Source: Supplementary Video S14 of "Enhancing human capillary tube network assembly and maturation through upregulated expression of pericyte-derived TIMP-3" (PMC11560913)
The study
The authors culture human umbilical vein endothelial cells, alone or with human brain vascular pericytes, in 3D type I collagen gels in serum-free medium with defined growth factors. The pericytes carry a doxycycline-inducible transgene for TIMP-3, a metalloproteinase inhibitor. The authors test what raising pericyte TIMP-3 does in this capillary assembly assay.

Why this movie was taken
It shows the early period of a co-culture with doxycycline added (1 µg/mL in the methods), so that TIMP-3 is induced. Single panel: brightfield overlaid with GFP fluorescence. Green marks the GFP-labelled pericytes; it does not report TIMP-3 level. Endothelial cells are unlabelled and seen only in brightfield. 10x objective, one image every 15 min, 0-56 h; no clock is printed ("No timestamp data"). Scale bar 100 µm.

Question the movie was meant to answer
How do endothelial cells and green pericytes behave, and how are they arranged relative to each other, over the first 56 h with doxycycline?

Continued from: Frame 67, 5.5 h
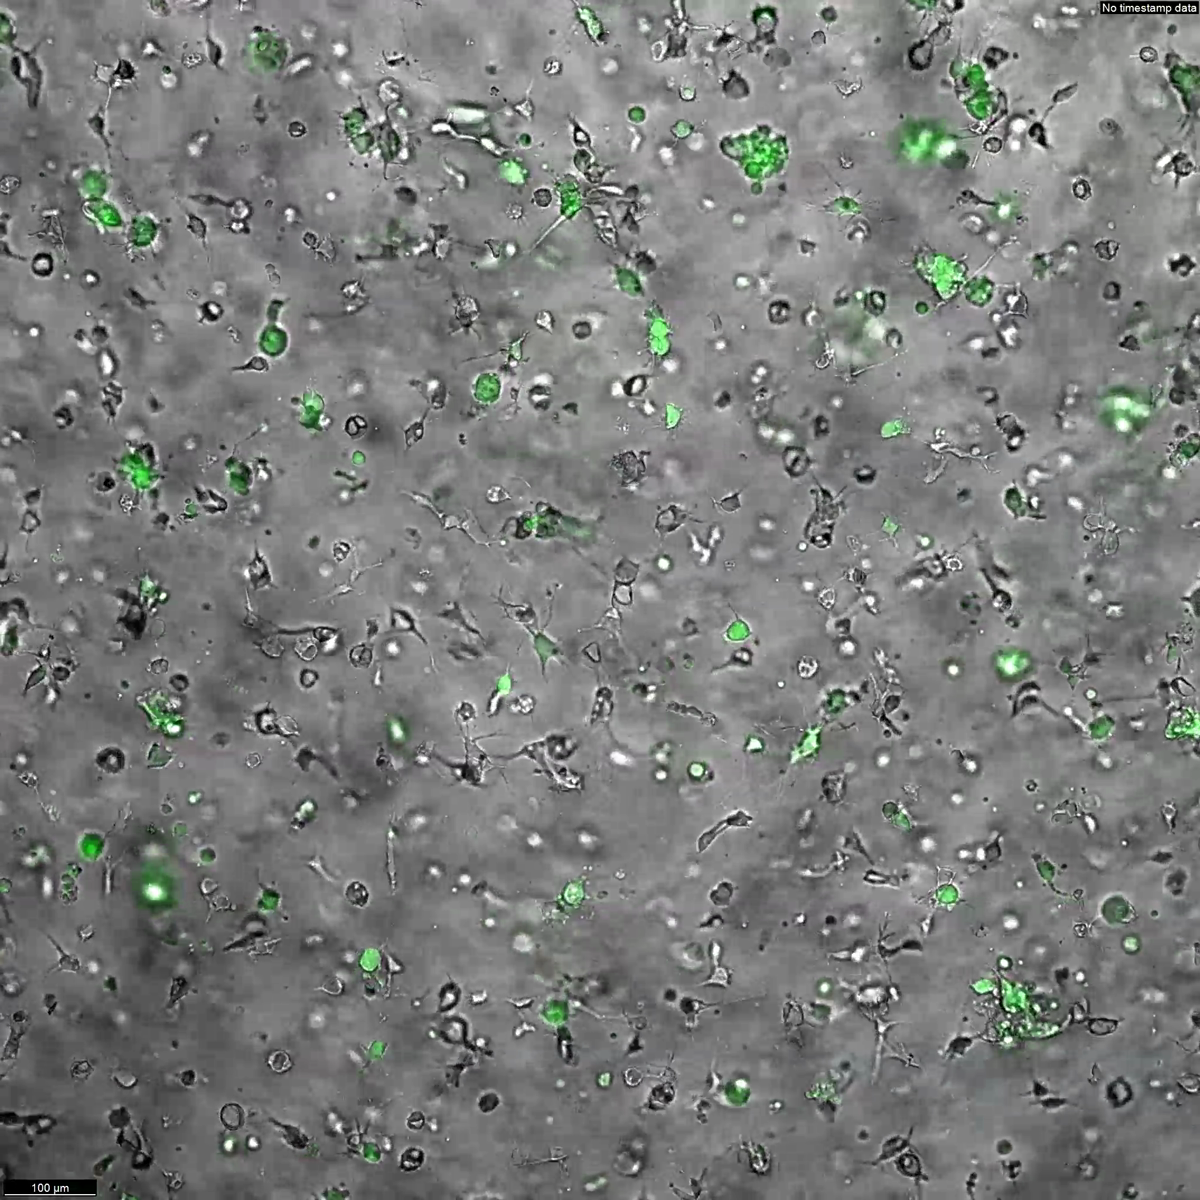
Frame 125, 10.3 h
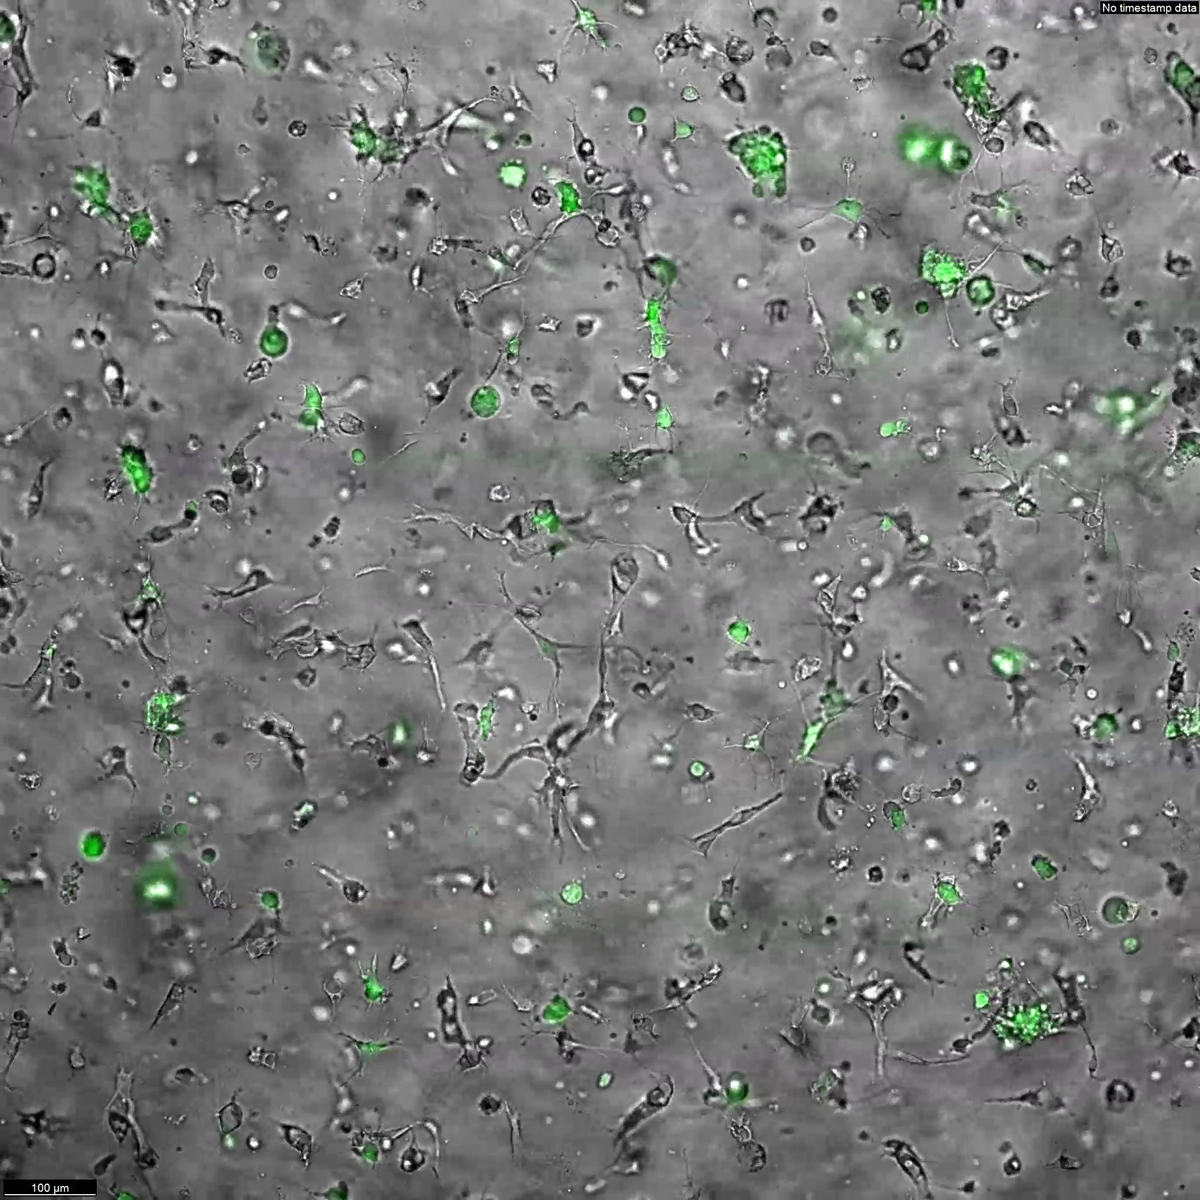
The endothelial cells are now assembling short multicellular cords, the first sustained organisation in this culture. In the centre, separate bodies have joined into a branched cord several cells long. Nearby, two neighbours bridged by about 7 h and then connected toward a third, and that link has lasted, unlike earlier tentative contacts. Cell-cell adhesion and traction that aligns collagen probably stabilise these links. The pale body flagged at 5.5 h has given way to slender, branched processes, weakening the lumen reading. Several elongated cells elsewhere have pale compartments that could be vacuoles or nascent lumens, but I cannot confirm open tubes.

The pericytes mostly stay put, but one already reaches for endothelial cells: from about 7.5 h it sends fine beaded processes to the end of the new central cord, by 9 h it is stretched about 60 µm between its old site and that cord, and by 10.3 h it has let go and shortened. The angular pericyte beside this cord keeps long arms toward it while its GFP fades, so its arms now look unlabelled. Another spiky cell has grown long lateral processes; most remain rounded or clumped. Pericyte contact therefore begins with the first cords under doxycycline, but does not yet last.

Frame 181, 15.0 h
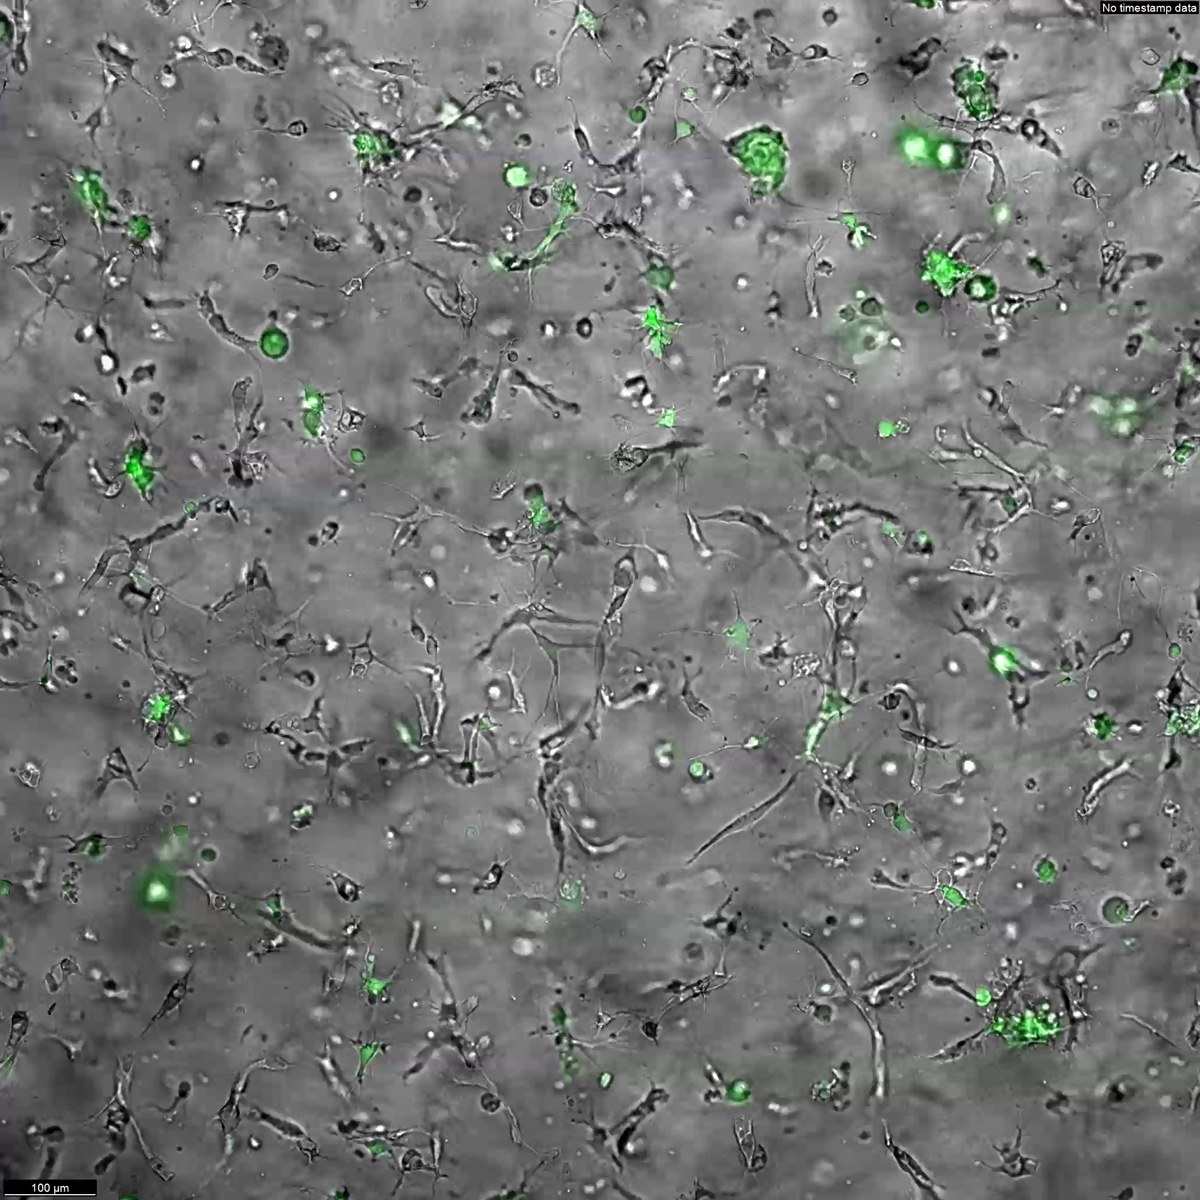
The endothelial cells are extending and merging their short cords into longer, branched ones, so assembly continues with doxycycline present. Right of centre, one cell of a linked pair lengthens steadily from about 11 h and by about 13 h reaches a neighbouring group, making an arc that continues toward an elongated pericyte. Other cells, including a branched cell near a large pericyte clump, have drawn out into long, smooth processes. Traction along aligned collagen probably guides these joins, with some local proteolysis making room. Pale strips within several cords could be slit-like lumens, but refraction at their edges looks similar; I cannot confirm tubes.

One pericyte now breaks the pattern of staying compact: from about 11.5 h it stretches into a long curved band where a slender cord ran earlier. This may be early recruitment, or the pericyte may have filled out its own process. A large round pericyte probably lyses: its GFP vanishes within one 15-minute interval at about 11 h, while its body stays in focus as a dark, granular remnant. Sudden loss of a soluble protein with the body still in place fits membrane rupture better than movement out of focus. Most others remain clumped or spiky, so visible recruitment still lags cord assembly.

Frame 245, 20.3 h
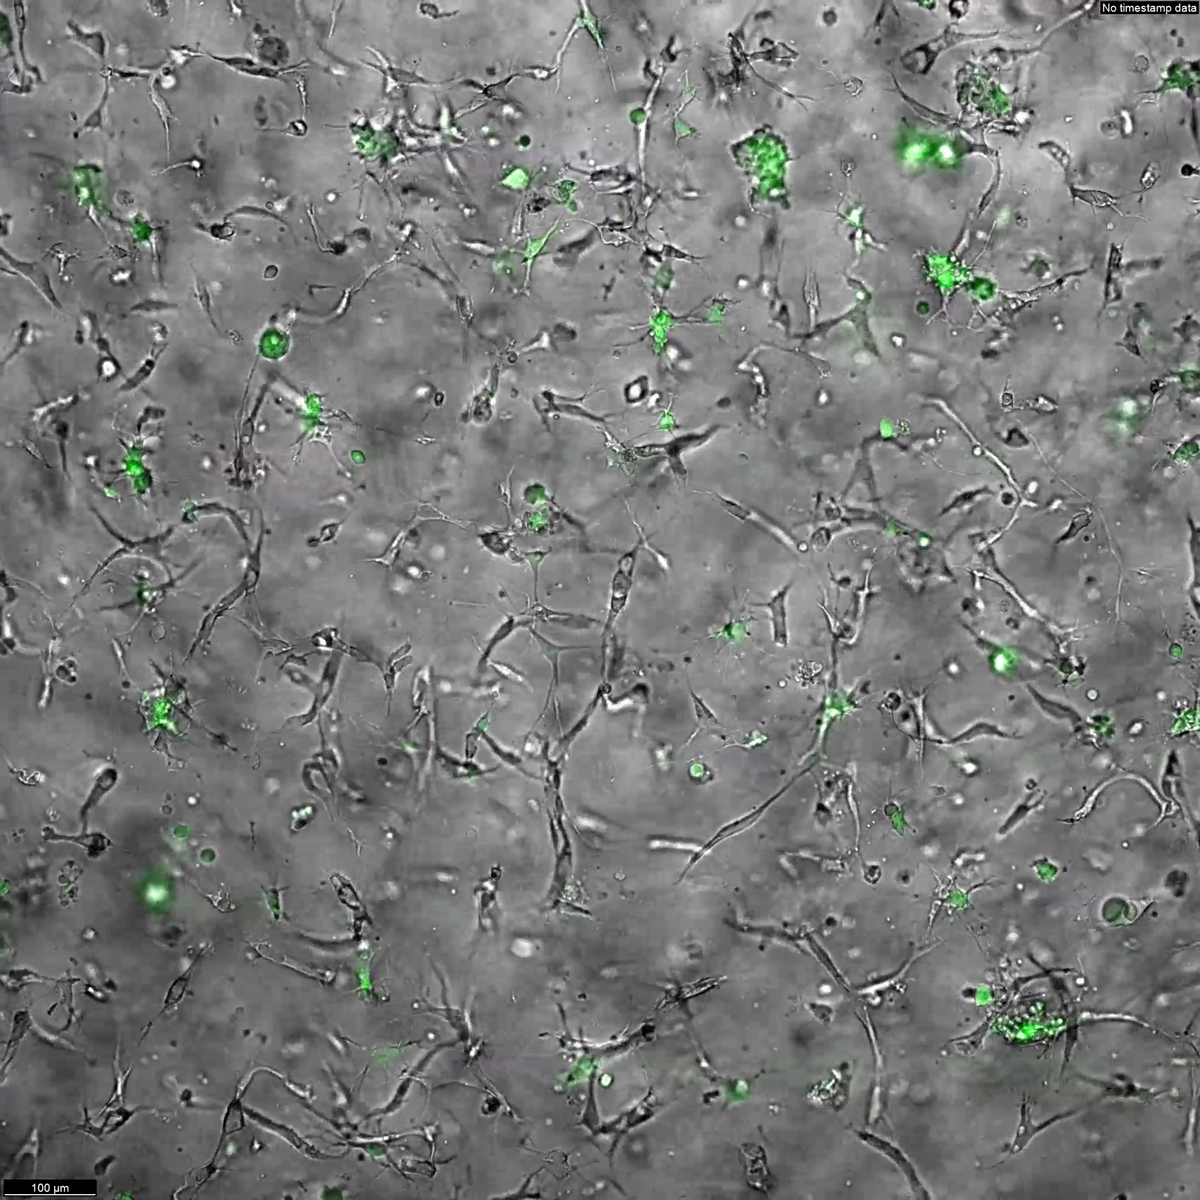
The endothelial cells are consolidating short cords into longer, branched ones while still revising weak links. On the left, separate neighbours join into a continuous arch. Right of centre, a fan of branches gives way by about 17 h to one smooth strand, which reaches cells below. The central cord persists, suggesting mature adhesion, but the arc I described at 15 h has broken up and re-formed along a different line, so that link was not stable. Smooth parallel edges and pale cores are commoner, probably from matrix clearing and vacuole fusion, but open lumens remain unproven.

The pericytes mostly stay clumped or spiky, and contact often comes from endothelial extension: one cord reaches a spiky clump by 20 h, after a thin process had already bridged the gap. The curved pericyte band shortens into separate, smaller bodies, weakening my recruitment reading. The forked pericyte beside the central cord keeps its body and its fine feet on or near the cord, although its GFP is now almost undetectable. Visible pericyte coverage therefore still lags cord growth, but some thin strands that look endothelial are pericytes; attributing the lag to TIMP-3 needs the control.

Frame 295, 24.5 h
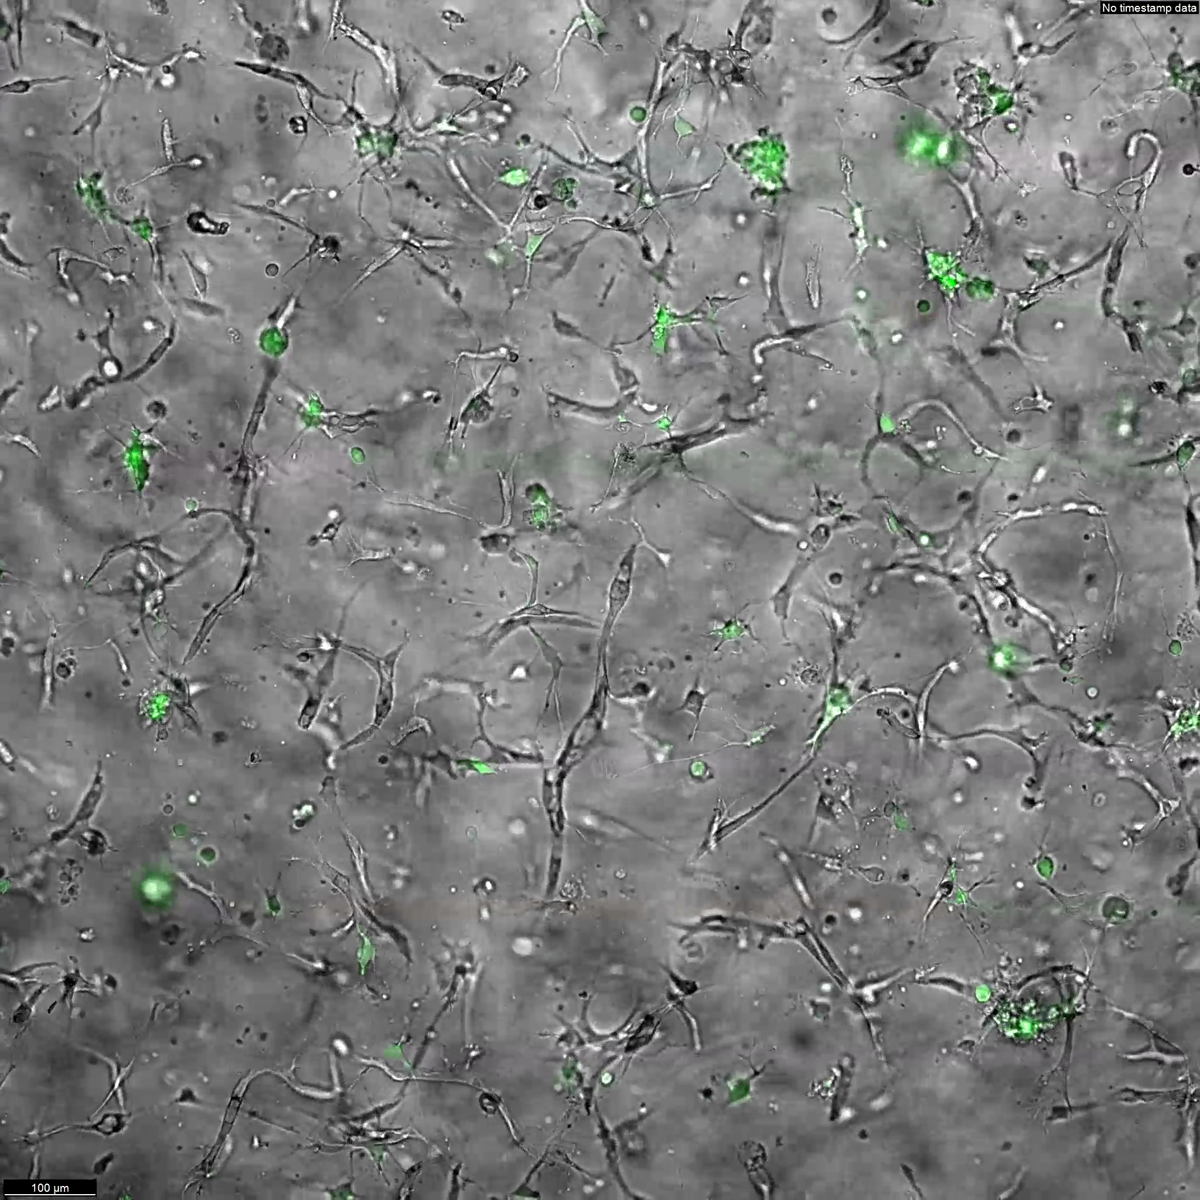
The endothelial cells are now joining short cords into larger branched networks, while weak links still break. Below the large upper pericyte clump, one cord extends downward and by about 22-23 h meets a small pericyte, linking through to a cord below, and this connection persists. On the left, separate segments become one long cord, and the central cord stays intact and straighter. These survivors probably have strong junctions and load-bearing collagen. The smooth strand I described at 20.3 h was not stable: it separates by about 22 h, and its upper and lower parts bend into new arches. Wider, smooth-edged segments could be developing tubes, but I cannot confirm open lumens.

The pericytes still move little, and endothelial extension makes most new contacts. One small pericyte beside the central cord elongates along a process joining it, a possible local recruitment. The main clumps remain spiky, with no sustained coverage. Network assembly therefore continues with doxycycline; any slowing or recruitment defect needs the control.

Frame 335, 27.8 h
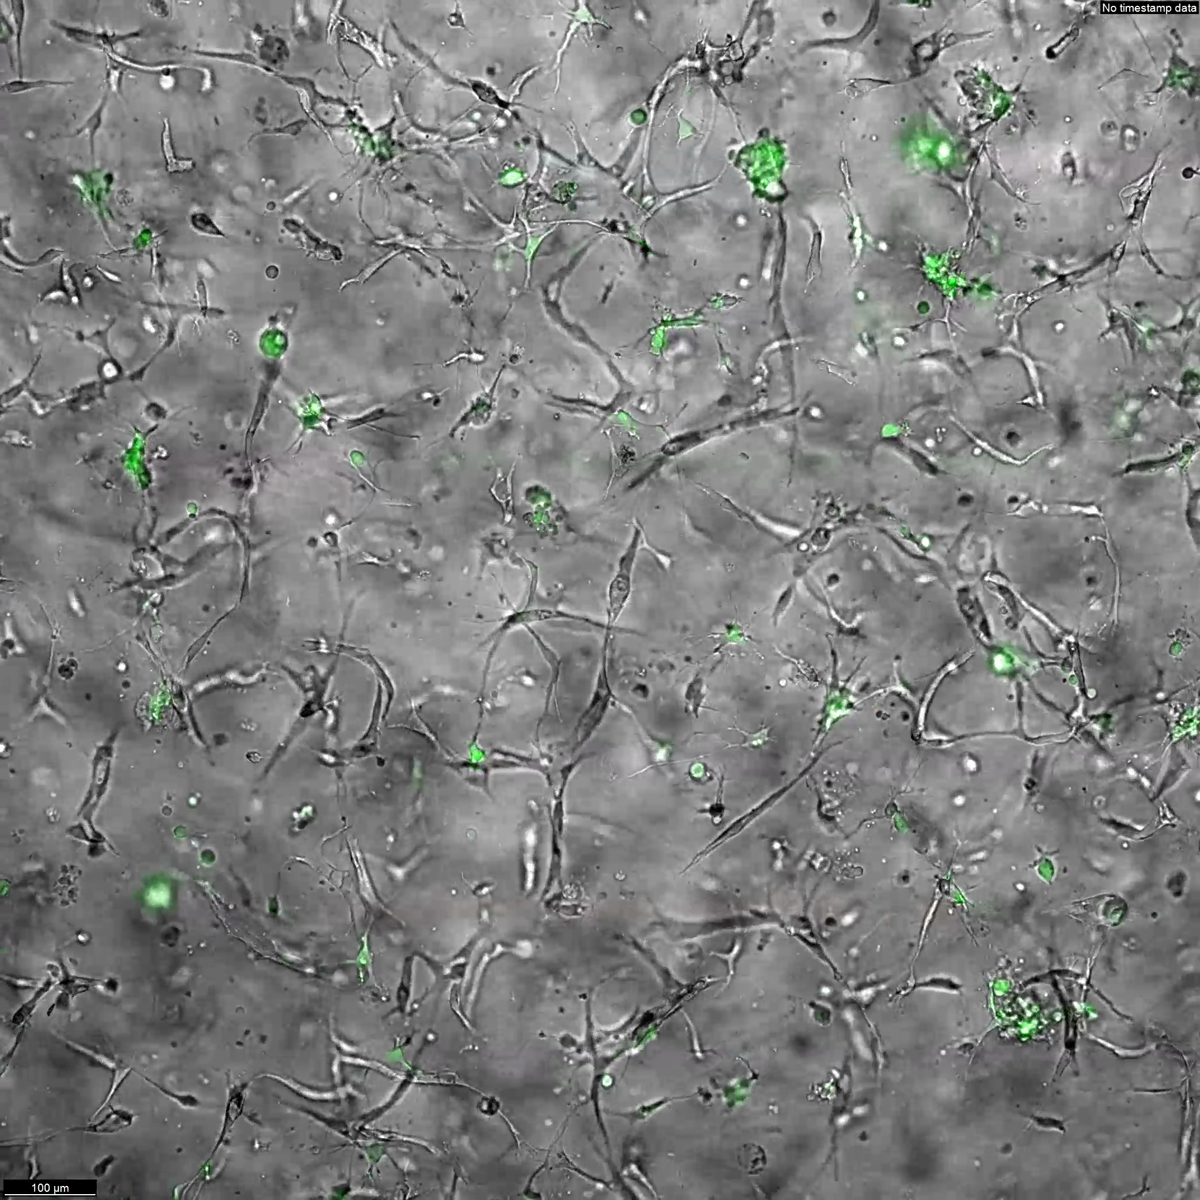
The endothelial cells are still rebuilding the network, strengthening some cords while dropping side branches. The cord below the large upper pericyte clump loses its sideways branch by about 25.6 h and grows straight down instead, so its link through the small pericyte, which I called persistent at 24.5 h, has broken; the loop beneath that pericyte also disappears. Nearby, an oblique cord straightens and thickens into a smooth-edged segment, and by about 26.2 h a new curved strand joins the upper network to cells beside it. Tension along aligned collagen probably favours these straight paths. The central cord persists. Tube-like profiles are becoming more convincing, but open lumens remain unproven.

The pericytes change shape without covering cords. One branched cell stretches laterally by about 26.2 h, and the main clumps stay put. The pericyte beside the central cord rounds up early, weakening my recruitment reading. Cord remodelling still outpaces pericyte association under doxycycline.

